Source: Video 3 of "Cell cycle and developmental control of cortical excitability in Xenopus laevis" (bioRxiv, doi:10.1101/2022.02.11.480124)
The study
The authors film filamentous actin (F-actin) at the cell cortex of Xenopus laevis oocytes, activated eggs and embryos, and quantify how the cortical signal changes over time at different stages.

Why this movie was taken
It compares oocytes before and after activation. Oocytes were injected with mRNA for GFP-UtrCH, a fluorescent probe that binds F-actin (grayscale, brighter where there is more F-actin), and matured with progesterone. Left panel: a mature oocyte, arrested in meiosis II. Right panel: a different oocyte that was recently activated (about 15 min earlier according to the figure legend) with the calcium ionophore ionomycin, which mimics fertilization, and is entering interphase. Each panel is a small area of cortex, gently compressed under a coverslip; confocal maximum-intensity projection, 60x objective. The clock is min:sec and runs from 00:00 to 08:15 over 100 frames, so about 5 s per frame. Scale bar 20 µm.

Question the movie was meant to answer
How does the cortical F-actin signal behave over space and time in each oocyte, and do the two differ?

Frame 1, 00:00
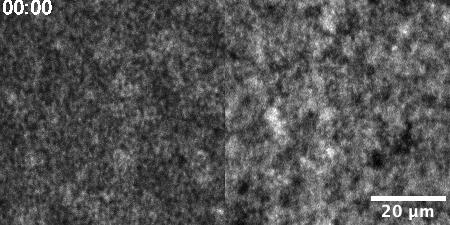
The cortex is the thin actin shell beneath the oocyte's plasma membrane, where filaments are continually nucleated, crosslinked, pulled on by myosin-II and disassembled. Rho-family GTPases, acting through formins and Arp2/3, set much of that balance. The mature oocyte is held in meiosis II by high Cdk1-cyclin B activity. Ionomycin raises cytosolic calcium, which triggers cortical granule exocytosis and cyclin B destruction, so Cdk1 falls and the egg moves toward interphase. In other work, activated frog eggs and embryos have shown excitable cortical waves of Rho and F-actin. The experiment asks whether actin assembly is steady or dynamic in each state, and whether activation changes it.

At the start, the arrested oocyte's cortex carries a low, fairly even UtrCH signal with only faint mottling, consistent with a thin, spatially uniform actin network. The activated oocyte's cortex is already patchier: F-actin is concentrated in irregular domains several micrometres across, separated by actin-poor gaps, suggesting that local assembly and disassembly are out of balance from place to place. The higher overall signal may reflect more F-actin, but these are different cells, and probe expression could differ. One frame cannot show whether the patches are stable structures or snapshots of travelling waves; their lifetime and movement will decide.

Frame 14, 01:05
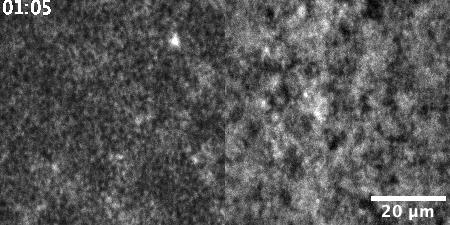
The activated oocyte is rebuilding its cortical actin within tens of seconds, so the patches are transient states of assembly rather than fixed structures. The brightest F-actin domain holds its place for about 20 s, then breaks up and is gone by about 00:45. Actin-poor gaps fill while others open, and by 01:05 a new domain has gathered beside a small, persistent punctum. Local nucleation followed by disassembly, perhaps driven by pulses of Rho activity, would explain this turnover. Lateral flow or shifts in cortical height could contribute. I see no coherent front yet, so travelling waves remain unproven.

The arrested oocyte's network stays low and nearly even, apart from one focus, about 2–3 µm across, that emerges around 00:20 and intensifies in place through 01:05. Its steady, stationary growth suggests local actin accumulation, possibly around a membrane-trafficking event, though UtrCH alone cannot identify the cause. The meiotic cortex can therefore assemble actin locally, but here it does so in isolation, without the widespread remodelling seen after activation.

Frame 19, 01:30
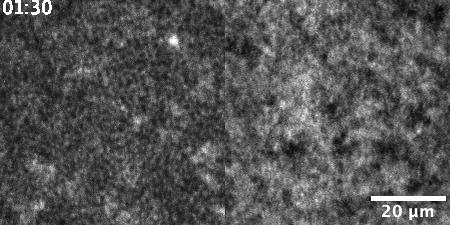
The activated oocyte completes another local cycle of F-actin accumulation and loss. The domain that had gathered by 01:05 narrows into a bright ridge by 01:10–01:15 as an actin-poor gap opens along one side, then breaks up and is largely gone by 01:25. The punctum beside it fades too, so it was less persistent than I suggested. Meanwhile, gaps on the ridge's other side fill with diffuse F-actin, leaving a broader, weaker domain by 01:30.

Assembly is therefore rising in neighbouring cortex as the old domain disassembles, as an excitable Rho–actin system would predict, with delayed inhibition ending each pulse. The initial narrowing could instead reflect myosin-driven contraction or one-sided disassembly. The spread is too diffuse to call a travelling front.

The arrested oocyte's bright focus stays in place but has stopped clearly intensifying, suggesting that assembly and loss now roughly balance there. A few faint patches become slightly more distinct elsewhere, so its meiotic cortex is quiet but not static.

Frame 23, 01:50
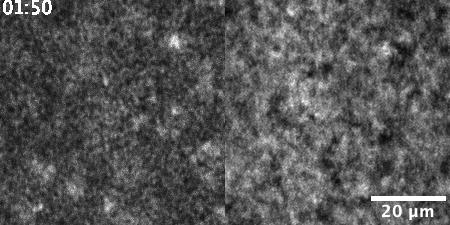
The activated oocyte keeps exchanging actin-rich and actin-poor cortex. The broad F-actin domain present at 01:30 holds its place until about 01:40, then shrinks to a weaker, fragmented remnant by 01:50 as new gaps open around it. Meanwhile, the row of actin-poor gaps beyond it largely fills by 01:40–01:45, and the gap on its other side, which lasted until 01:45, is mostly filled by 01:50. Neighbouring patches are thus out of phase, each rising or falling over roughly 10–20 s. That fits local pulses of nucleation ended by delayed disassembly, probably Rho-driven, although no Rho signal is recorded here. Domains fade in place and gaps fill diffusely, so I still see no travelling front.

The arrested oocyte's bright focus stays put but becomes dimmer and more diffuse, suggesting that loss now slightly exceeds assembly. Its faint patches largely keep their positions, and one or two small ones strengthen, so its actin is remodelled more slowly and more locally.

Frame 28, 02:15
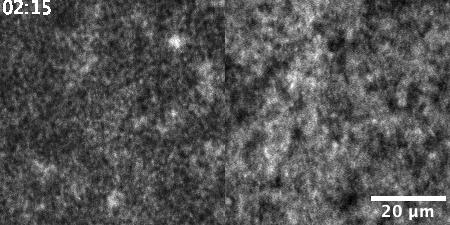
The activated oocyte runs its cortical actin through opposite changes at different sites. One flank loses F-actin from about 01:55: its signal halves by 02:05 at the outer end of an oblique groove, and the inner end follows about 20 s later. Across the field, a patch of cortex about 5 µm wide does the reverse first, building F-actin to a peak at 02:00–02:05 and losing much of it by 02:15. Between them, two gaps present at 01:50 shrink or fill as new ones open, and one small domain brightens in place from about 02:00. The stepwise loss along the groove could be depletion passing into neighbouring cortex, as a refractory wake would, or two sites that happen to be staggered. The apparent bright band beside the groove owes much to a fixed strip of uneven detection, so it is not evidence of large-scale coordination.

The arrested oocyte's focus recovers a compact, bright form by 02:00–02:10, so its earlier dimming was a fluctuation. A second compact focus builds from about 01:50 and is distinct by 02:10, while other patches strengthen or fade slowly, so new sites arise independently.

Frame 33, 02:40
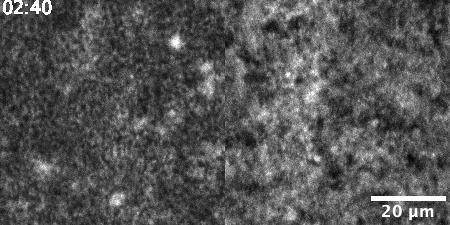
The activated oocyte's depleted flank regains F-actin, so its loss was temporary. The oblique groove stays poor until about 02:25, then breaks into separate gaps as F-actin rebuilds; its outer end, lowest at 02:05–02:10, is almost back to average by 02:40. The patch across the field that peaked near 02:05 reaches its own low at 02:30, less than half its peak signal, and is already recovering by 02:40. Elsewhere F-actin gathers into a domain by 02:25–02:30, then resolves into a ridge that strengthens from 02:30 to 02:40 about 8 µm from an older bright spot, which shrinks to a punctum.

Loss for roughly 30 s followed by recovery, at sites that are out of step, fits a refractory period followed by renewed nucleation. The handover from spot to ridge suggests local coupling, but the ridge brightens in place, so no front is visible.

The arrested oocyte's focus stays bright and fixed. Several existing patches, including one that is compact by 02:35, strengthen slowly where they are, so its actin accumulates at multiple sites without widespread turnover.

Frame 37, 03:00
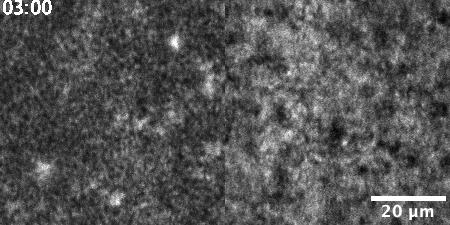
The activated oocyte disassembles the ridge built by 02:40 while another site rises to a second peak. The ridge weakens by 02:45–02:50 and has fallen to average or below by 02:55–03:00, without visibly moving. Across the field, the 5 µm patch that was lowest at 02:30 climbs steadily to a new maximum at about 03:00, some 55 s after its previous peak. That return is the first sign that a site can repeat its cycle of assembly and loss, as an excitable or oscillatory Rho–actin circuit would allow. A compact patch elsewhere brightens around 02:45–02:50, then disperses by 03:00 as a narrow gap opens beside it. A deep new gap opens by 02:55–03:00, next to a fresh punctum, while the older punctum fades. Fading in place does not exclude a weak or short wave; two peaks at one site do not establish one either.

The arrested oocyte keeps its foci in place. One diffuse patch becomes slightly more compact, while part of another fades, consistent with slow, independent turnover at each site.

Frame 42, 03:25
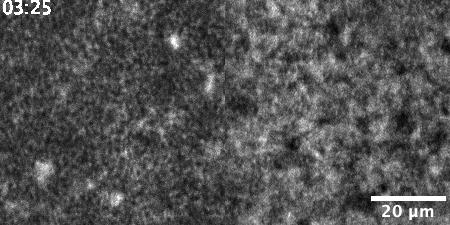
The activated oocyte keeps cycling F-actin at separate sites. The 5 µm patch that peaked at 03:00 loses half its signal and is at a low by 03:20–03:25, about 55 s after its last one, so its assembly–disassembly cycle is repeating at a steady pace. Elsewhere, a narrow oblique groove opens around 03:10, lengthens by 03:15–03:20, then starts to break up. The deep gap seen at 03:00 is lowest near 03:00–03:05 and fills by 03:20 as its punctum fades. That punctum lasted only about 20 s, so it gives little support to the idea of a separate, longer-lived structure. The overall contrast between rich and poor cortex hardly changes, so the state of the cortex as a whole is steady while its sites turn over. Activation of nucleation followed by delayed inhibition would explain such cycles; no front is visible by eye here.

The arrested oocyte keeps its brightest focus fixed. An elongated patch becomes more compact by 03:20, a central cluster grows more diffuse, and a small new focus builds from about 02:55, so its sites change slowly and independently.

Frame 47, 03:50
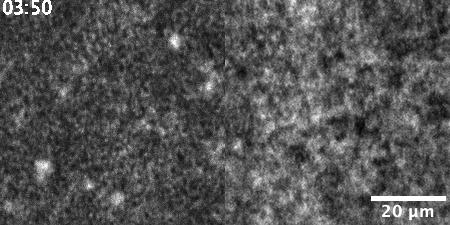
The activated oocyte brings one site back to a third peak. The 5 µm patch that was lowest at 03:25 roughly doubles its F-actin signal by 03:50, close to 55 s after its previous maximum, so recovery from depletion is regular there. Neighbouring cortex follows other timings: a slit about 8 µm long deepens by 03:35–03:40, then fills, becoming average by about 03:55, while the gap at its end is deepest at 03:40–03:45 and still poor at 03:50. A broader stretch of cortex on the same flank is depleted by 03:40 and starts to recover by 03:50. Two large gaps present at 03:25 have largely filled. Sites therefore share a similar pulse of loss and recovery but not a common phase, perhaps because Rho inhibition decays at different times; a fold displacing the cortex could also make a slit. There is no new actin-rich territory: the brighter strip is a fixed imaging feature.

The arrested oocyte's first focus stays fixed but dims slightly, while a large patch elsewhere becomes compact by 03:45 and now rivals it. Its elongated patch shrinks to a smaller spot with a faint fringe, so sites still turn over independently.

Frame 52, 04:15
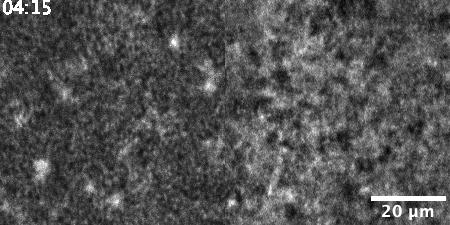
The activated oocyte swaps rich and poor cortex again. The 5 µm patch that peaked at 03:50–03:55 falls to about half by 04:15–04:20, its third decline. On the way it forms a bright arc, so the accumulation has shape as well as rhythm. Across from it, the slit breaks up from about 04:05 and mostly fills by 04:15, and the gap at its end also recovers. A neighbouring gap deepens to half the mean around 04:00–04:05, then shrinks after 04:10, so depletion there was reversible, which argues against a lasting object displacing the cortex. By 04:15 the contrast between rich and poor cortex is slightly lower than at 04:00, as old gaps fill before new ones deepen. Loss and gain remain local, without a visible front.

A straight F-actin streak about 10 µm long appears by 04:10 and persists at 04:15, probably filaments bundled by crosslinkers or aligned by tension.

The arrested oocyte keeps its bright foci fixed. One cluster becomes more compact around 04:05–04:10, and two fainter patches strengthen, again slowly and locally.

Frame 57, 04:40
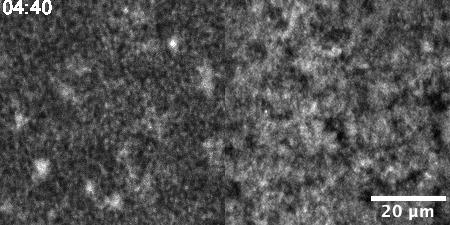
The activated oocyte quickly dismantles the straight F-actin streak, which weakens by 04:20 and is no longer distinct by 04:25. Stable bundling therefore looks unlikely; a brief alignment of filaments, or a small wrinkle passing through the projection, would fit better. Elsewhere, the 5 µm patch that has cycled since 02:00 passes its low at 04:20 and is above average again by 04:35–04:40, still near its 55 s rhythm. Several gaps fill diffusely by 04:40, while one near the middle of the field lasts throughout and deepens and lengthens from 04:35. A deep new gap opens on the far flank from 04:30, and a ridge gathers at another edge by 04:35–04:40. Sites only micrometres apart thus remain in different phases, probably because local nucleation and delayed inhibition are only loosely coupled. There is no coherent advancing front.

The arrested oocyte keeps its brightest foci in place, but one compact focus spreads into a dimmer, elongated patch by 04:35, while a smaller one sharpens. Even its established foci can disperse, though over tens of seconds and independently of their neighbours.

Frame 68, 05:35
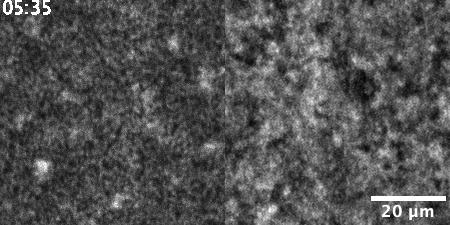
The activated oocyte's cortex becomes a little more even, then patchy again. The long-lasting central gap is shallower by 04:55–05:00 and no longer stands out by 05:10, while an oblique groove beside it opens and closes within about 20 s. The 5 µm patch completes a fourth peak at about 04:55, then drifts to average and stays there, so a site can fall out of rhythm. Contrast between rich and poor cortex is lowest at 05:05–05:15 and rises again by 05:35 as gaps open on both sides. One rounded gap, about 7–8 µm wide, develops from 05:15–05:20, is deepest at 05:30 at about a third of the average signal, and holds a faint ring-like signal. Disassembly in a refractory phase could explain it, but so could local cortical displacement or a late exocytic event; UtrCH cannot distinguish these. A second gap starts to deepen about 8 µm away as the first peaks.

The arrested oocyte loses some of its foci: a small one fades from 05:00 and is almost gone by 05:30, and a compact bright one dims and spreads by 05:25–05:35. Another bright focus persists, so its sites have limited lifetimes and remain uncoordinated.

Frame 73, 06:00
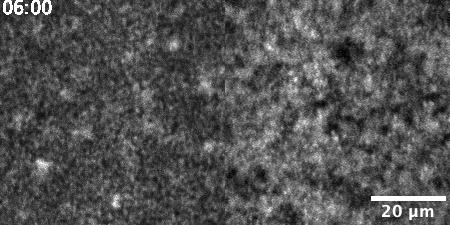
The activated oocyte refills the rounded gap seen at 05:35 within about 10–15 s: it is over half recovered at 05:40 and near average by 05:45–05:50. So brief a gap fits transient depletion or displacement better than a lasting cortical lesion, although a small exocytic event is not excluded. As it fills, the gap about 8–9 µm away, distinct by 05:40, deepens and persists to 06:00. Depletion passed on to neighbouring cortex would look like this, but so would two independent sites. F-actin also gathers into a narrow streak by 05:40–05:45, shortens to a compact patch by 05:50, then loosens as gaps open beside it from 05:50–05:55. Meanwhile, one flank fills diffusely, but a bright domain near its edge fades and new gaps appear there by 06:00. Local nucleation followed by delayed disassembly remains the likeliest explanation; myosin contraction might help condense the streak. Gain and loss still lack a common direction.

The arrested oocyte's main foci stay in place: the brightest shrinks slightly, another narrows and sharpens by 05:50, and one elongated patch weakens. Its meiotic cortex therefore reshapes existing sites without widespread turnover.

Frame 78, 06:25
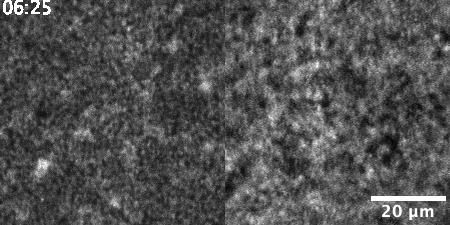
The activated oocyte again closes one depleted site while opening others. The large gap that took over by 05:40 stays deep to 06:05, is half recovered by 06:15 and close to average by 06:25, so depletion there lasted about 45 s from its first deepening, roughly twice as long as in the rounded gap beside it. Another gap, about 20 µm away, is distinct at 06:05–06:15 and filled by 06:25, while an arc of F-actin beside it persists. A central actin patch peaks around 06:10–06:15, then fragments. By 06:20 small gaps on the far flank have joined around a surviving F-actin core, making a ring-shaped depletion about 8 µm across. Local disassembly around a site of continued nucleation could produce this; an exocytic or endocytic event remains possible. The varied gap lifetimes suggest that recovery from inhibition differs between sites. No front is visible.

The arrested oocyte keeps its brightest focus, now slightly broader, while two other foci dim, one nearly fades and another sharpens, consistent with slow, independent turnover.

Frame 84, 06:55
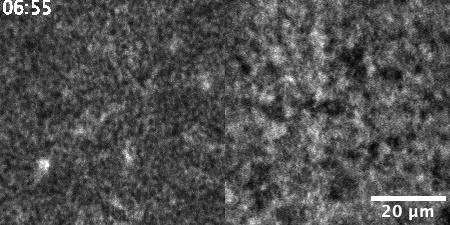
The activated oocyte refills one set of actin-poor sites while opening another. The ring-shaped depletion seen at 06:25 holds through 06:30, breaks up by 06:35–06:40 and is filled by 06:45, so its cortex recovers within about 25 s. A second gap, deepest at 06:30–06:35, is also largely filled by 06:50. Meanwhile, a small gap beside a punctum in the middle of the field does the opposite: it deepens from 06:35–06:40, reaches about half the average signal by 06:50 and lengthens into a row of gaps by 06:55. On the flank, a curved groove is clearest at 06:40, then gives way to two deep gaps that persist to 06:55. The groove could be the wake of a short wave segment, but it does not advance; staggered refractory periods at loosely coupled sites remain the simpler explanation here.

The arrested oocyte's brightest focus becomes more compact, while a faint patch strengthens in place from about 06:40 into a distinct elongated focus. Another focus spreads into a streak by 06:35, so site reshaping remains slow and local.

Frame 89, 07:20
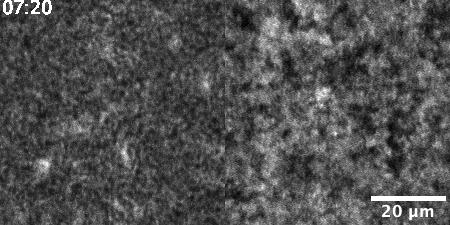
The activated oocyte rebuilds F-actin in the centre of the field while depleting cortex on one flank. The row of central actin-poor gaps starts to break up by 07:05 and is largely filled by 07:10. A focus about 3–4 µm across brightens at its edge from 07:00 and is still there at 07:20, when the cortex around it is more even. Renewed nucleation as inhibition decays would explain both changes, with the focus perhaps a site of stronger Rho activation or some myosin-driven condensation. Of the two deep gaps noted at 06:55, one stays deep to about 07:10 and then becomes shallower and more diffuse, while the other fills sooner. About 20 µm from the focus, smaller gaps give way to an elongated depletion roughly 14 µm long by 07:15–07:20. Recovery and loss remain staggered, without an advancing front.

The arrested oocyte keeps its main foci in place; the brightest dims slightly and the newer elongated one persists, so its sites still outlast most domains in the activated cortex.

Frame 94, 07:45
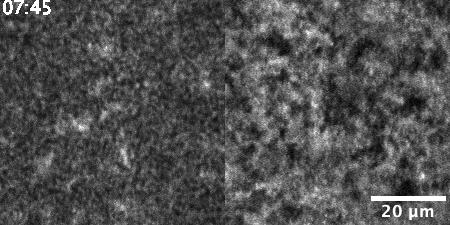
The activated oocyte sharply depletes cortex beside its central F-actin focus. The focus weakens by 07:30, while actin-poor grooves on either side of the neighbouring cortex spread and merge by 07:40–07:45 into a depleted area roughly 10 µm across. Its border mostly keeps average F-actin, so it stands out by contrast more than by new assembly. Also, a gap elsewhere lengthens obliquely: its first end is lowest at 07:25–07:30, a site 6 µm along at 07:35–07:40, and one 11 µm along at 07:45, refilling behind as it goes. Depletion therefore advances at about 0.5 µm/s over some 10 µm. This is the clearest local propagation so far, as expected if disassembly or Rho inhibition spreads to adjacent cortex; staggered independent gaps could still imitate one such segment. The long flank depletion breaks up and partly fills as two deep gaps open nearby.

The arrested oocyte disperses its brightest focus into a dim, elongated patch by 07:40–07:45, while another patch becomes brighter and more compact and the elongated focus persists. Even its strongest site is therefore reversible, but change is still slow and local.

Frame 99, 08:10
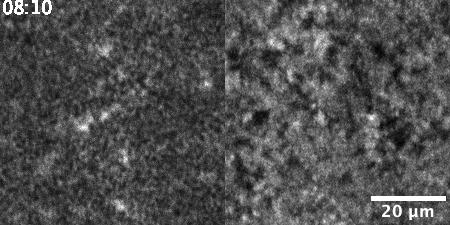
The activated oocyte refills its central depletion after building a new F-actin focus beside it. The depleted area stays deep through 07:55, then fills diffusely by 08:05, leaving a narrow groove along its far side. The focus grows from average cortex at 07:45 to a peak at 08:00–08:05, about 5 µm from where the earlier focus stood, and is weaker by 08:10. It is fresh accumulation more than condensation of the border. Such recovery fits renewed nucleation as inhibition wanes. A deep gap on the flank fills while another opens roughly 9–10 µm away by 08:05, a spacing and delay like those of the 07:25–07:45 gap; weak local spread could produce both, as could independent sites. A third gap deepens across the field by 08:10.

The arrested oocyte strengthens a small patch into a distinct focus by 07:55, which persists, and makes another more compact, while its elongated focus holds and a diffuse patch fades. A focus that had decayed by 07:40 brightens again at the same place by 08:05, so some sites keep a local predisposition to assemble actin. Both cortices turn over actin, but after activation remodelling is widespread and rapid, whereas in meiotic arrest it remains sparse, slower and largely fixed in place.

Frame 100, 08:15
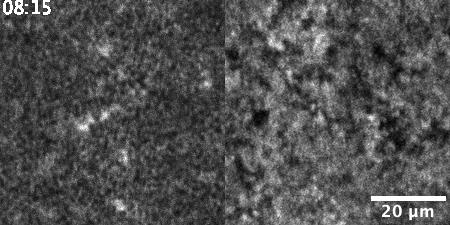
The activated oocyte is still turning over cortical F-actin as the movie ends, though 5 s shows only part of a cycle. One deep actin-poor gap keeps its place and shape, while another, about 17 µm away, partly fills. Across the field, the deep gap seen at 08:10 becomes more broken as neighbouring cortex loses signal, and the F-actin focus near it weakens further. Sites still differ in phase, as expected if local nucleation and delayed inhibition, probably through Rho, are loosely coupled. Five seconds is too short to test propagation.

The arrested oocyte keeps all its main foci in place. Over the whole movie, the activated cortex rebuilds F-actin everywhere, and its fluctuations tend to return after 55–60 s; depletion or enrichment also shows a weak tendency to reach cortex 6–10 µm away within 20–30 s. The meiotic cortex changes slowly at a few sites and shows no such rhythm. That fits release from Cdk1-dependent arrest, but one cell per state and an actin probe alone cannot establish the cause.

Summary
F-actin at the frog oocyte cortex is set by the balance between nucleation, contraction and disassembly. The arrested meiosis II oocyte starts with a thin, almost uniform network at 00:00, then builds isolated foci from about 00:20. By 02:40 several are present; they stay in place, change over tens of seconds to minutes, and show no repeating rhythm. The site that was brightest at 02:40 and 04:15 is faint by 06:55, while another has become the brightest.

The activated oocyte is patchy from the start and stays so. Smoothed over a few micrometres, about 44% of its cortex changes by more than 15% within 20 s, against about 1% in the arrested oocyte. Bouts of depletion or enrichment last about 20 s on average and tend to return after 55–60 s. One patch about 5 µm wide peaks at 02:05, 03:00, 03:55 and 04:55, then loses its rhythm. Neighbours are mostly out of phase. Local nucleation with delayed inhibition would explain this. In other work, F-actin recruits the Rho inhibitor RGA-3/4, which ends each Rho pulse, and a circuit with little inhibitor gives pulses that travel only a short way (PMC9206115). Rho was not recorded here.

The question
The movie shows a clear difference: F-actin fluctuates rapidly and roughly periodically across the whole activated cortex, but changes slowly at sparse, fixed sites in the arrested one. The 02:05–04:55 cycles, and 05:25–05:50, show the rhythm and turnover.

It does not show a sustained travelling front. Propagation is weak and short: on average a fluctuation tends to reach cortex 6–10 µm away within 20–30 s, and the best single case is the depletion that advances about 10 µm at 07:25–07:45. This looks like a poorly ordered excitable cortex, between isolated pulses and true waves. Another oocyte of the study, filmed through activation, has similar slow foci before ionomycin and fluctuations with a period near 60 s, growing in amplitude, afterwards, which supports activation as the cause. Falling Cdk1 may permit it, since Cdk1 holds RhoA inactive in starfish oocytes (PMC5636809), but was not measured. Brightness cannot be compared safely between the two cells.

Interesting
1. The arrested oocyte builds long-lived actin foci that were absent or faint at 00:00. One site is recognisable from 02:40 to 08:15, another decays and re-forms in the same place, and by 08:15 several form a row about 10 µm long. Foci also appear in the second oocyte before activation. They could be trafficking or adhesion-like sites, or a response to compression. I am confident of the foci, not their cause. Vary compression, add membrane and endocytic markers, and inhibit Arp2/3 or formins.

2. The activated oocyte's gaps refill after different delays: half within 20 s, nine in ten within about 35 s, a few after more than a minute. This could reflect uneven Rho inhibition, but pigment granules or organelles shadowing the cortex could mimic depletion. Confidence is moderate. Image active Rho, F-actin and membrane together, with transmitted light for granules.

3. The activated oocyte's sites can keep a 55 s rhythm for several cycles and then drop out. This could mean that the cortex sits near the threshold of excitability soon after activation, so that noise starts and stops local cycling. Confidence in the rhythm is good, in the interpretation low. Follow the same sites for longer as the egg moves through interphase, and shift the balance of Ect2 and RGA-3/4. The larger bright territory in this panel is no guide, because it follows a fixed imaging strip.

